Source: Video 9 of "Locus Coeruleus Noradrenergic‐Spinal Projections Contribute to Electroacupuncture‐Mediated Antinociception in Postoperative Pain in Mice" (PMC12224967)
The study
The authors use a plantar incision in the mouse hindpaw as a model of postoperative pain, apply electroacupuncture at the ST36 acupoint, and examine noradrenergic neurons of the locus coeruleus and neurons of the spinal dorsal horn.

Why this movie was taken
It belongs to a set (Videos 9-11) of in vivo miniscope imaging through a GRIN lens over the lumbar dorsal horn, at single-neuron level, with pinch applied to the skin receptive field. AAV2/9-CaMKII-GCaMP6s labels excitatory neurons (brighter when calcium rises). The set compares control, incised, and incised plus electroacupuncture mice; this one is probably the control, but the file does not say. Screen recording of the analysis software: left, "Preprocessed"; right, "Motion Corrected" view of the same field; below, "Manual ROIs" traces (e.g. C13, C15) against time in seconds, with a moving playhead. The recording lasts about 191 s; the time of the pinch is not marked. Spatial scale is not given.

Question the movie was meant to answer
How does calcium in individual spinal excitatory neurons behave over a recording with pinch of the skin, and in which cells does it change?

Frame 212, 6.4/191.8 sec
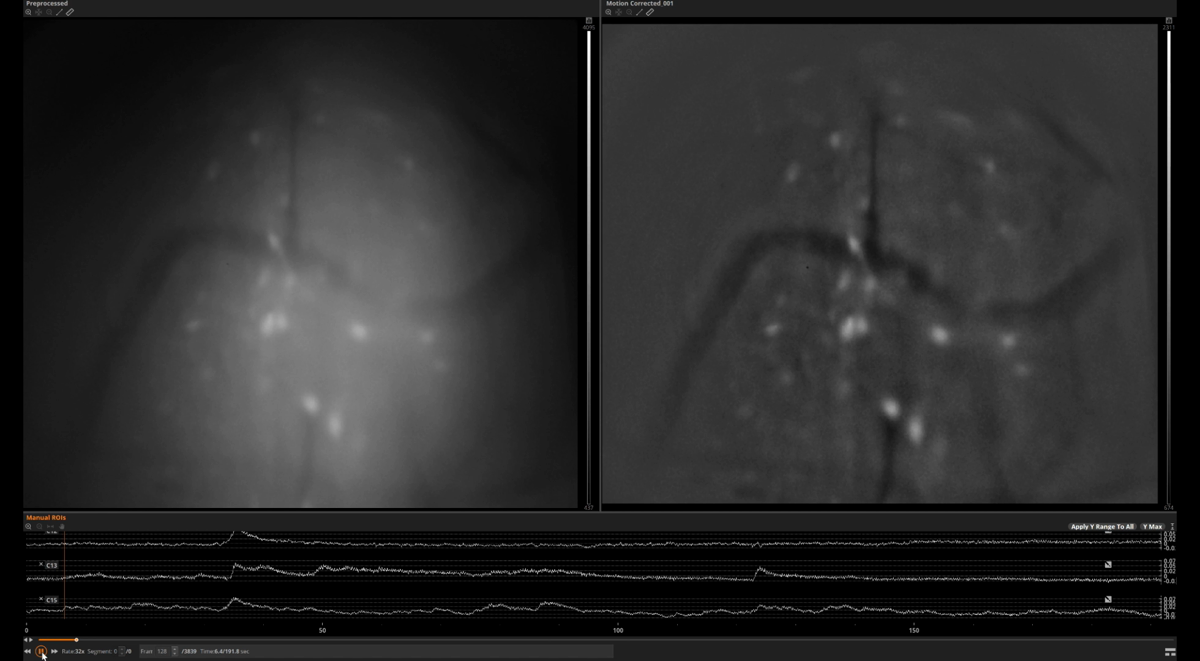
Excitatory neurons of the lumbar dorsal horn are near rest here, in the cord's first relay for touch and pain from the hindpaw. Other work shows that skin afferents release glutamate onto these cells, that local inhibitory neurons and descending noradrenergic fibres from the locus coeruleus restrain them, and that their output reaches projection neurons to the brain. When they fire, calcium enters through voltage-gated channels and NMDA receptors, and GCaMP6s brightens, decaying over a second or more, so it reports bursts rather than single spikes. A pinch should recruit high-threshold afferents, testing which neurons respond and for how long.

About fifteen to twenty somata stand out from a diffuse glow, probably out-of-focus neuropil and deeper cells, while branching blood vessels stay dark because haemoglobin absorbs light and their lumen lacks sensor. The brightest somata, including a close pair below the vessel crossing, are not necessarily the most active: sensor level, depth and resting calcium all contribute. At 6.4 s the visible traces, including C13 and C15, sit near baseline. The already plotted recording shows all three rising together near 35 s, and C13 again near 124 s; shared input such as pinch could explain the first rise, but no stimulus is marked.

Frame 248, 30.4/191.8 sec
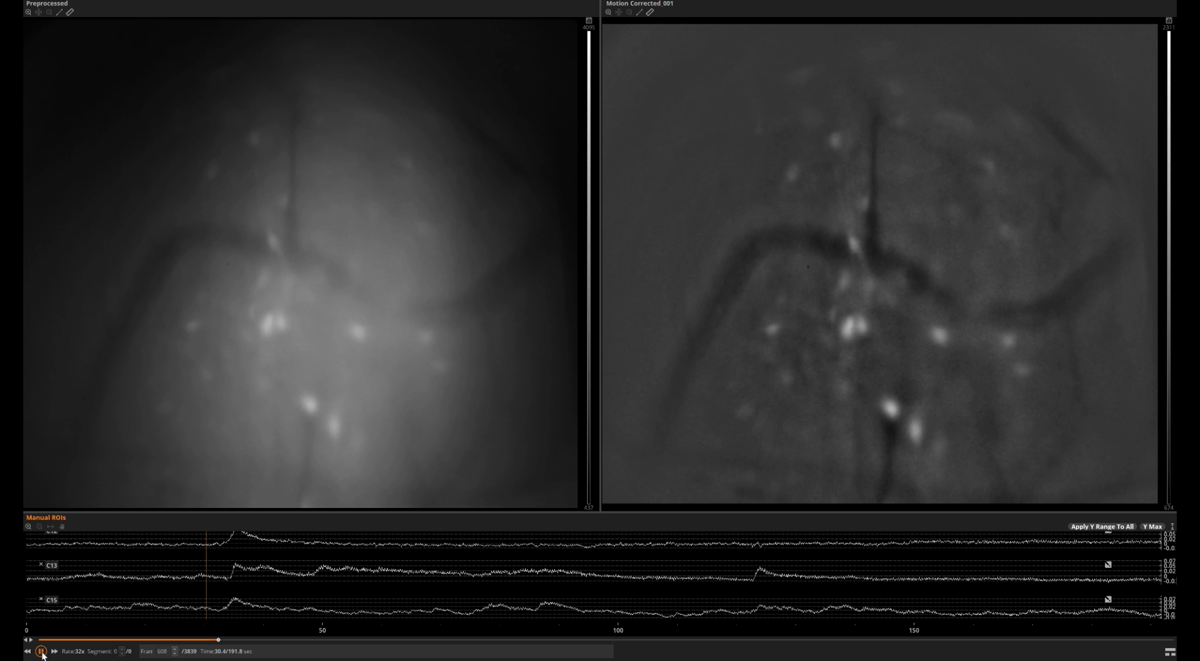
The dorsal horn network stays in its low-activity state, with small fluctuations that differ from cell to cell and no shared burst. C13 makes a low, slow rise that peaks near 12 s and a smaller one near 29 s, C15 makes its own near 20 s, and the trace above them stays almost flat. A small soma on the far side of the close pair from the bright lateral soma brightens with C15's rise, so it is probably the C15 cell. Such unsynchronised fluctuations probably reflect sparse spontaneous firing or weak local input; a strong pinch volley would be expected to recruit several cells together.

The cord also jolts in the uncorrected view near 10 and 24 s without any rise in the diffuse glow, so movement alone does not light up the network. The bright pair below the vessel crossing and the two lower somata show no lasting change. A few others fade modestly, most clearly one just below the crossing and one in the upper lateral field. Their calcium may be settling after earlier firing, although a slight focus shift or bleaching could contribute.

By 30.4 s the playhead sits about 4 s before the shared rise, so this interval provides a useful baseline. If pinch causes that rise, these neurons were not already strongly active beforehand.

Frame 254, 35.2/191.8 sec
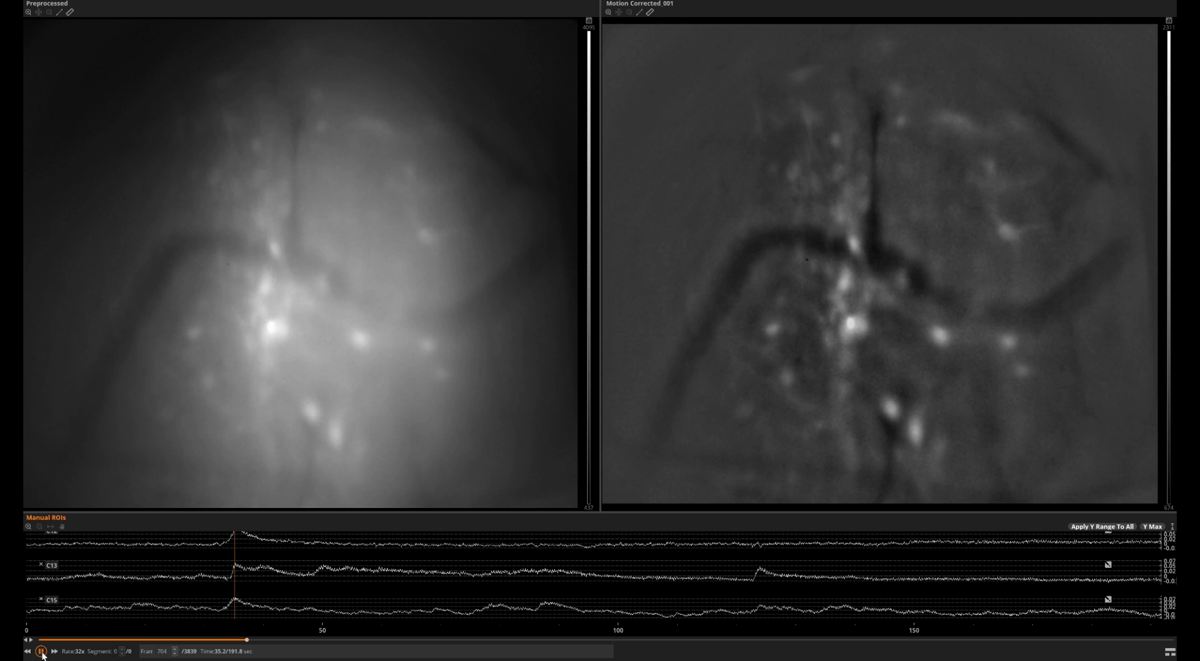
Many excitatory neurons now fire together, ending the quiet baseline. By 35.2 s a band of somata and surrounding neuropil has brightened alongside the straight vessel and past the vessel crossing, with the strongest signal around the close pair. The jump comes within the last few seconds: C13 rises abruptly, C15 more gradually, and the trace above them also climbs.

Recruitment is selective. A soma across the vessel, barely visible before, lights up with a hint of a process, whereas the two lower somata change little, so a uniform brightness change cannot explain the pattern. In other work, skin afferents end in somatotopic columns elongated along the cord; the band probably marks such an input zone, amplified by local excitatory connections.

This fits a pinch volley, but no stimulus is marked. The tissue also shifts slightly in the uncorrected view, so movement, perhaps withdrawal, could accompany the burst and add proprioceptive or touch input.

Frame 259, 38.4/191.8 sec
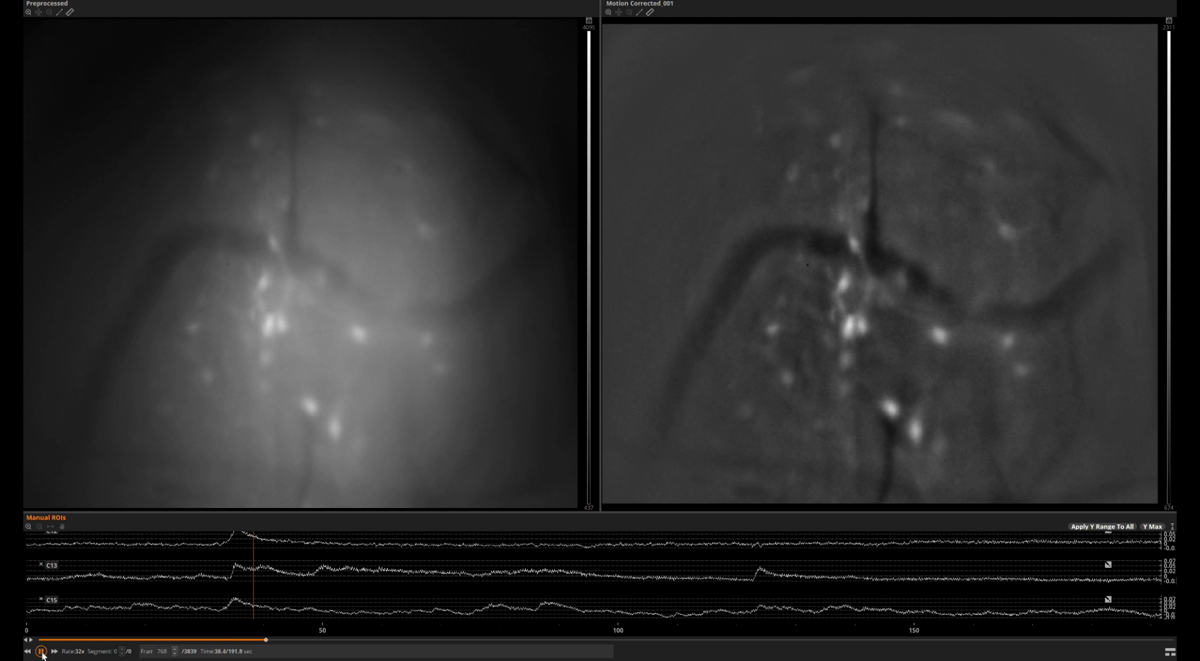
The shared burst is subsiding, and the excitatory neurons are separating into brief and prolonged responders. The diffuse glow along the band falls first, mostly in the first half of this interval, so the close pair again resolves into two somata and a short row of smaller ones stands out beneath it. The soma across the vessel also dims, while the two lower somata still change little.

C15 and the trace above it slope back toward baseline, at a pace that GCaMP6s decay and calcium removal by pumps and exchangers could largely explain if firing has dropped. C13 instead holds a plateau with small ripples. Since the sensor alone should have faded more by now, C13 probably keeps firing, through recurrent excitation, plateau potentials or continuing afferent input.

The drop in neuropil suggests that synchronous input has weakened, either because the stimulus ended, afferents adapted or local inhibition took hold. The tissue also drifts back in the uncorrected view, so some of the dimming could be focus.

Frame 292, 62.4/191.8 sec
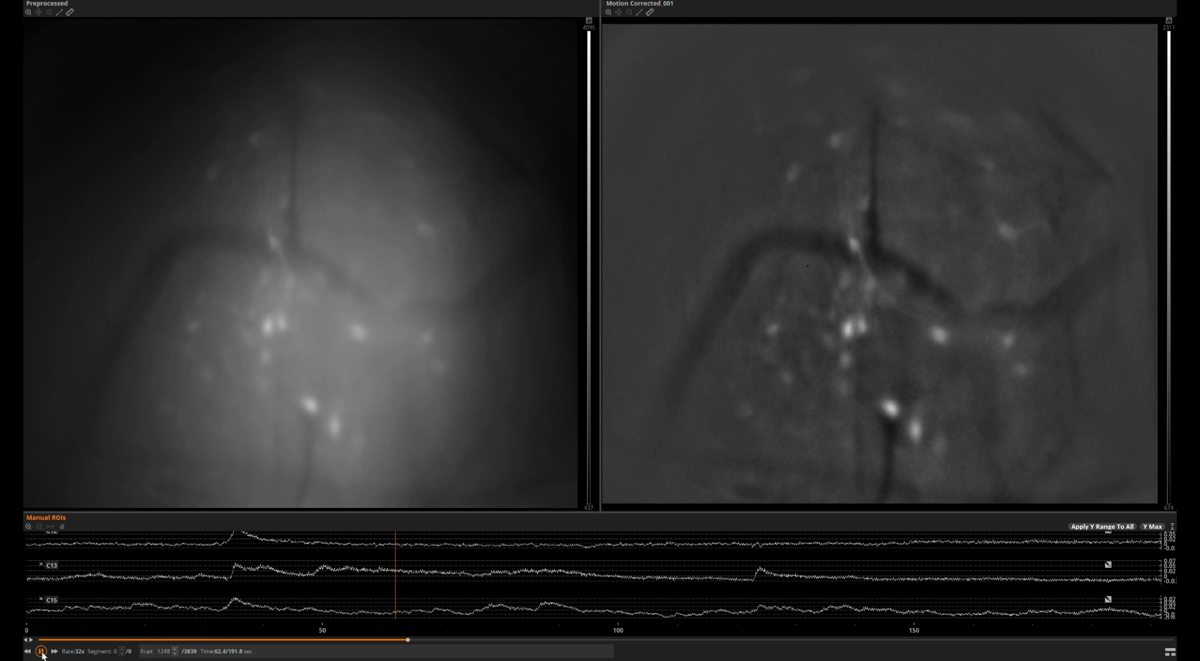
The dorsal horn network has returned to a low-activity state, but a few neurons keep their own activity. The soma just below the vessel crossing, still bright at 38.4 s, fades mostly within the first third of the interval and stays dim. The close pair also weakens, while the two lower somata show no matching loss, which argues against bleaching as the main cause, though small focus changes blur the pair for part of the time.

C15 and the trace above it settle near baseline. C13 sags, then rises again abruptly near 49 s, almost to its first peak, and declines slowly, still raised at 62.4 s. This refines the earlier plateau reading: C13 fires in renewed bouts, far outlasting sensor decay. Within about 2 s of that rise the soma beside the vessel crossing also brightens, with its process, and fades over about 10 s, so a small local group may share the drive. The field-wide glow stays flat, so a second strong shared volley is unlikely. Afterdischarge, sustained by recurrent excitation or plateau potentials, is a plausible cause; in other work, excitatory calretinin interneurons sustain excitation after strong activation (PMC6908433). Spontaneous firing or a weak input reaching only some cells remains possible.

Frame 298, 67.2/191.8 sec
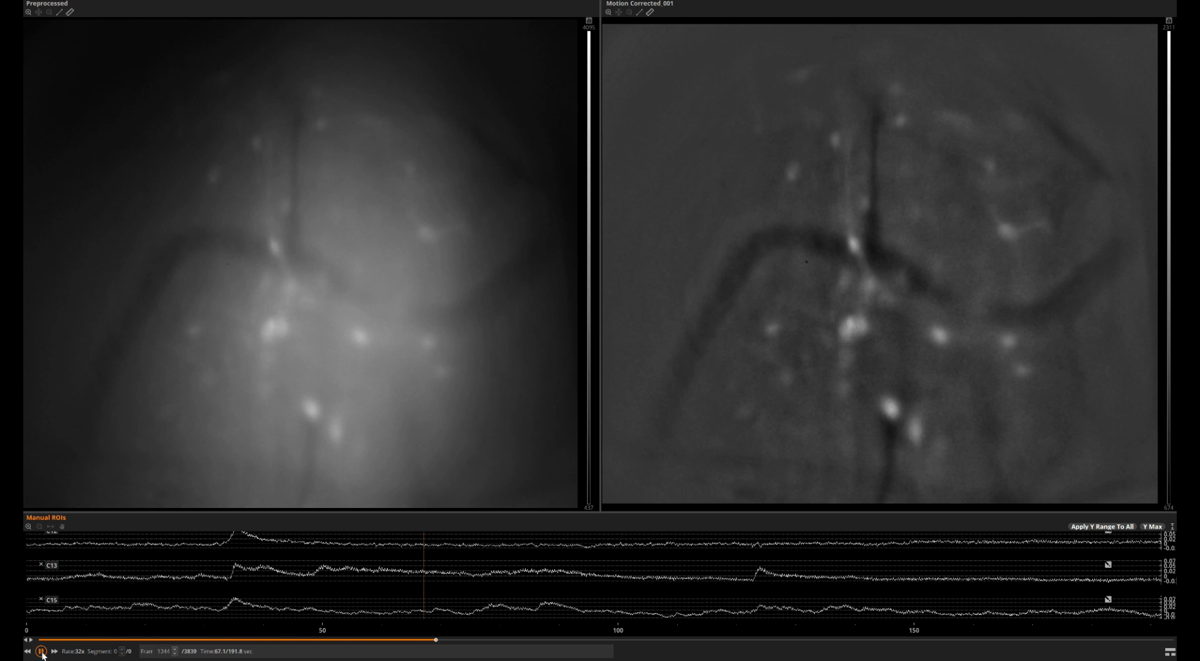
The excitatory neurons fire together again, about 29 s after the first burst. Within 1.6 s of 62.4 s the neuropil glow jumps across the field, then falls by about two-thirds by 67.2 s. The rise is about half as large as the first and lies mainly on the lateral side of the straight vessel, whereas the first was strong on both sides and brightest along the band. The cord barely moves, so calcium entry explains it far better than movement.

Selected somata join. The upper lateral soma brightens with its process, the soma beside the vessel crossing and one just below it rise, and a small soma near the far end of the straight vessel appears slightly later and is still bright at 67.2 s. The two lower somata gain nothing lasting.

C15 and the trace above it stay near baseline, and C13 continues its slow decline, so these three cells miss the wave. A second pinch, weaker or touching slightly different skin, would fit; pinch is known to drive dorsal horn neurons to very different degrees (PMC4123881). No stimulus is marked, so spontaneous drive remains possible.

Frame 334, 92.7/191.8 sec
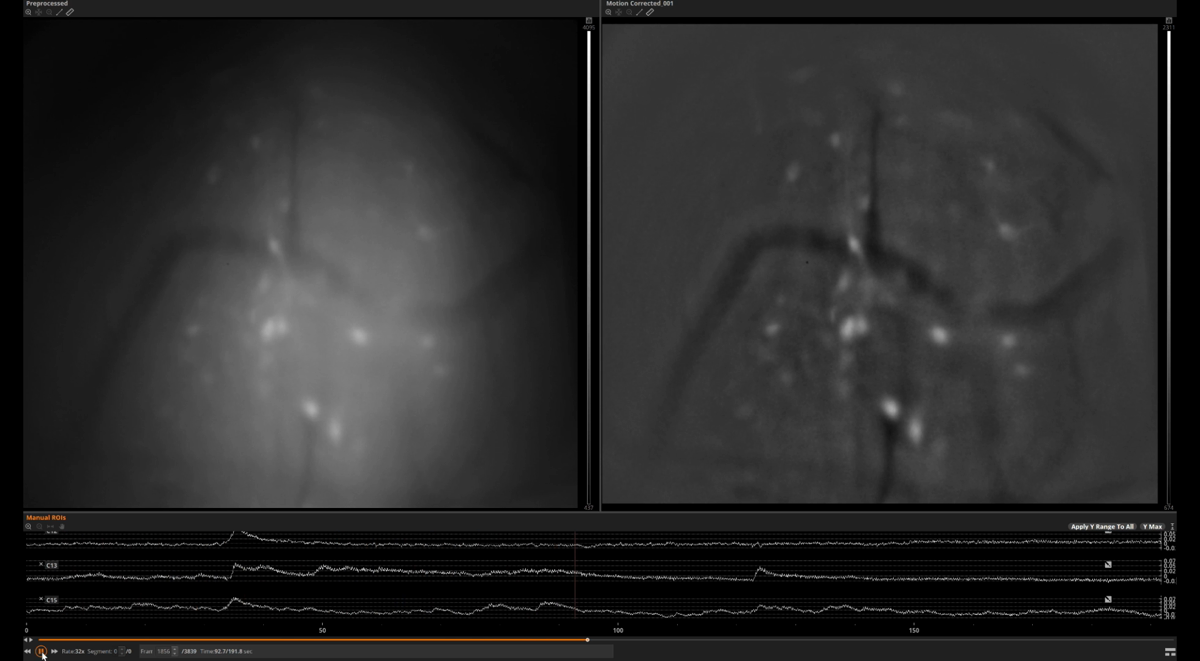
The excitatory neurons are active in a scattered, cell-specific way once the second wave has decayed, with no shared burst. C15 makes two slow rises, near 79 and 87 s, each lasting several seconds, and the soma matched to it brightens both times. C13 falls to a low near 76 s, then makes a broad rise of its own that stays up from about 84 to 90 s, roughly a third the size of its first jump, while the trace above them stays flat. Rises this broad probably reflect trains of spikes rather than single ones. C15 made a similar slow rise near 20 s, before any shared burst, so this looks like its own spontaneous or weakly driven firing. C13's could be a further bout of afterdischarge, or independent firing.

Somata also trade places. The small soma near the far end of the straight vessel fades over the first several seconds, as expected if its wave response ended. One beside the vessel, nearer the crossing, brightens abruptly near 73 s and then fades slowly over some 20 s, which suggests a spell of firing of its own. The upper lateral soma and its process dim slightly. The close pair changes sharpness, so focus may contribute to its changes. With the glow flat after its early decay, a strong pinch volley is unlikely here.

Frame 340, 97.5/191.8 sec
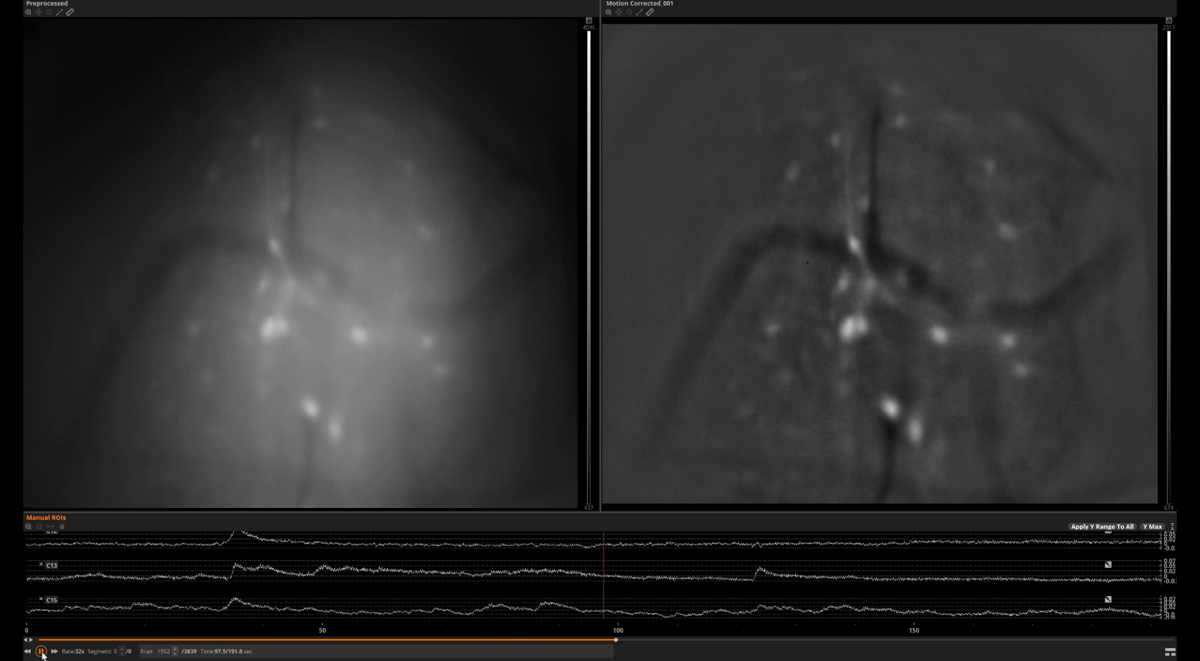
A third shared wave sweeps the dorsal horn network, about 30 s after the second, and the neuron beside the vessel crossing joins strongly. Within 1.6 s of 92.7 s the neuropil glow rises, mostly lateral to the straight vessel and about as much as in the second wave; by 97.5 s it has lost well over half of that gain. The cord hardly moves, so movement cannot explain it. The crossing soma brightens and a branched process lights up below it, one limb heading toward the bright lateral soma and another toward the close pair, with a thin fibre alongside the straight vessel. Somata below the crossing, the far lateral ones and the small soma near the far end of the vessel brighten too. The small soma's earlier fade was therefore a pause between waves.

Back-propagating spikes or synaptic input through NMDA receptors could fill dendrites this way, but I cannot tell dendrite from axon or prove that the limbs belong to one cell, and the close pair and one lower soma sharpen, so focus contributes. C13, C15 and the trace above them show no rise, and the upper lateral soma hardly responds, so the responding ensemble is only partly shared with the earlier waves. The regular spacing of three waves suits repeated pinches better than spontaneous activity, although none is marked.

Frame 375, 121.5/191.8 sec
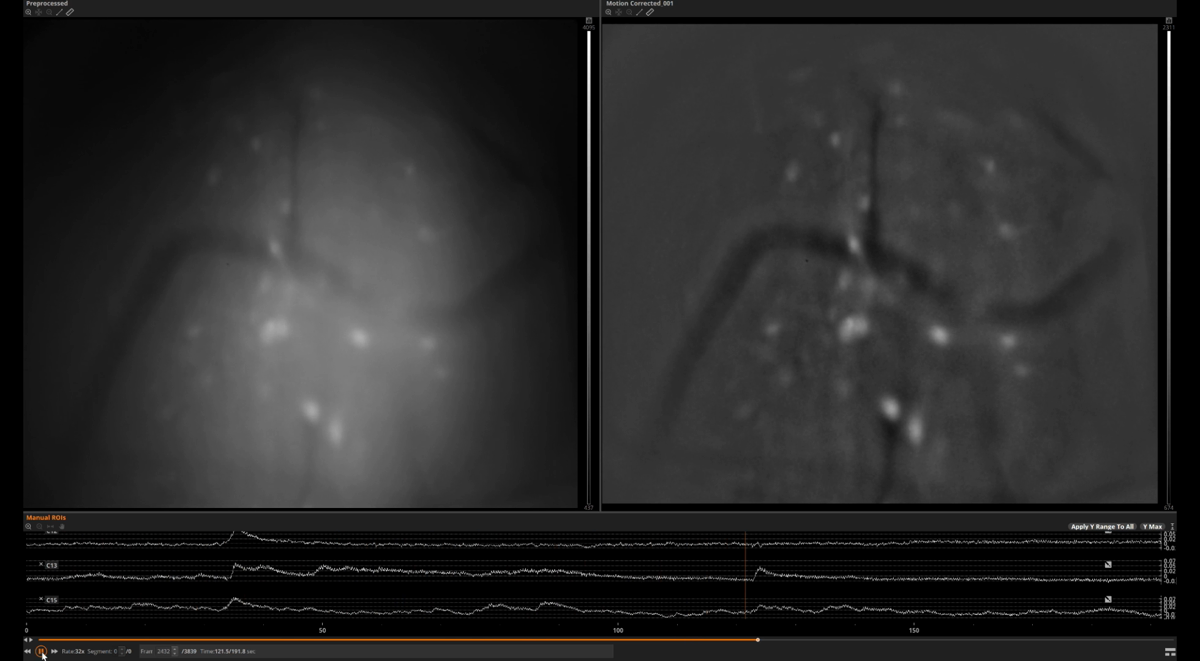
The dorsal horn network drifts back to a quiet state after the third wave, and the activity around the vessel crossing winds down last. The crossing soma brightens once more near 99 s, after the glow has mostly decayed, then fades over some seconds. The branched process below it is still distinct early in the interval, dims, and leaves only a faint trace of its limbs by 121.5 s; the thin fibre beside the straight vessel also fades. A single burst should clear from GCaMP6s within a few seconds, so this slower tail probably reflects renewed and then dwindling firing or synaptic drive, although slow calcium clearance or a focus change could contribute.

The far lateral somata and the small soma near the far end of the vessel also sink to their earlier level, and the small soma nearer the crossing makes a modest rise near 110 s. The close pair weakens and blurs, whereas the bright lateral soma holds nearly steady, so general bleaching is unlikely to be the main cause. C13, C15 and the trace above them stay near or below baseline, with no shared burst. C13's long decline has levelled off, so any new rise will start from rest as a fresh response rather than a continuation of its earlier prolonged activity.

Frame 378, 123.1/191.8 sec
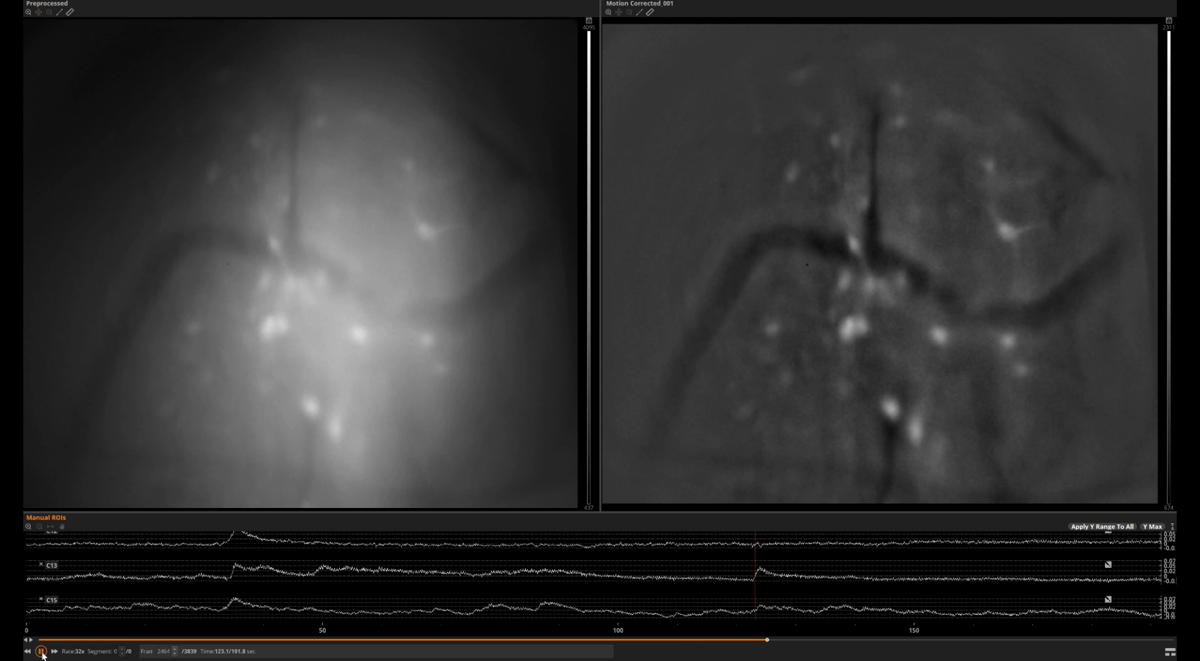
The excitatory neurons fire together again, the fourth shared wave and about 29 s after the third. The field is still quiet at first. Then, within at most about 1.6 s, the neuropil glow jumps, most strongly in a band on the lateral side of the straight vessel and its line below the crossing, rather than along the close-pair side that dominated the first burst. A row of somata lights up below the vessel crossing. The soma in the upper lateral field brightens sharply along with its process, probably the same cell recruited near 35 and 64 s. Cells stay almost in place and the two lower somata gain little over their surroundings, so selective calcium entry fits better than movement or refocusing.

C13 is on its steep rise, so that rise belongs to a population event rather than to C13 alone. The trace above stays flat, although it joined the first burst: the responding ensemble overlaps but is not identical. A further pinch could do this, with slightly different skin contact or local inhibition deciding which cells respond. The stimulus remains unmarked, but waves about 30 s apart look like repeated stimulation.

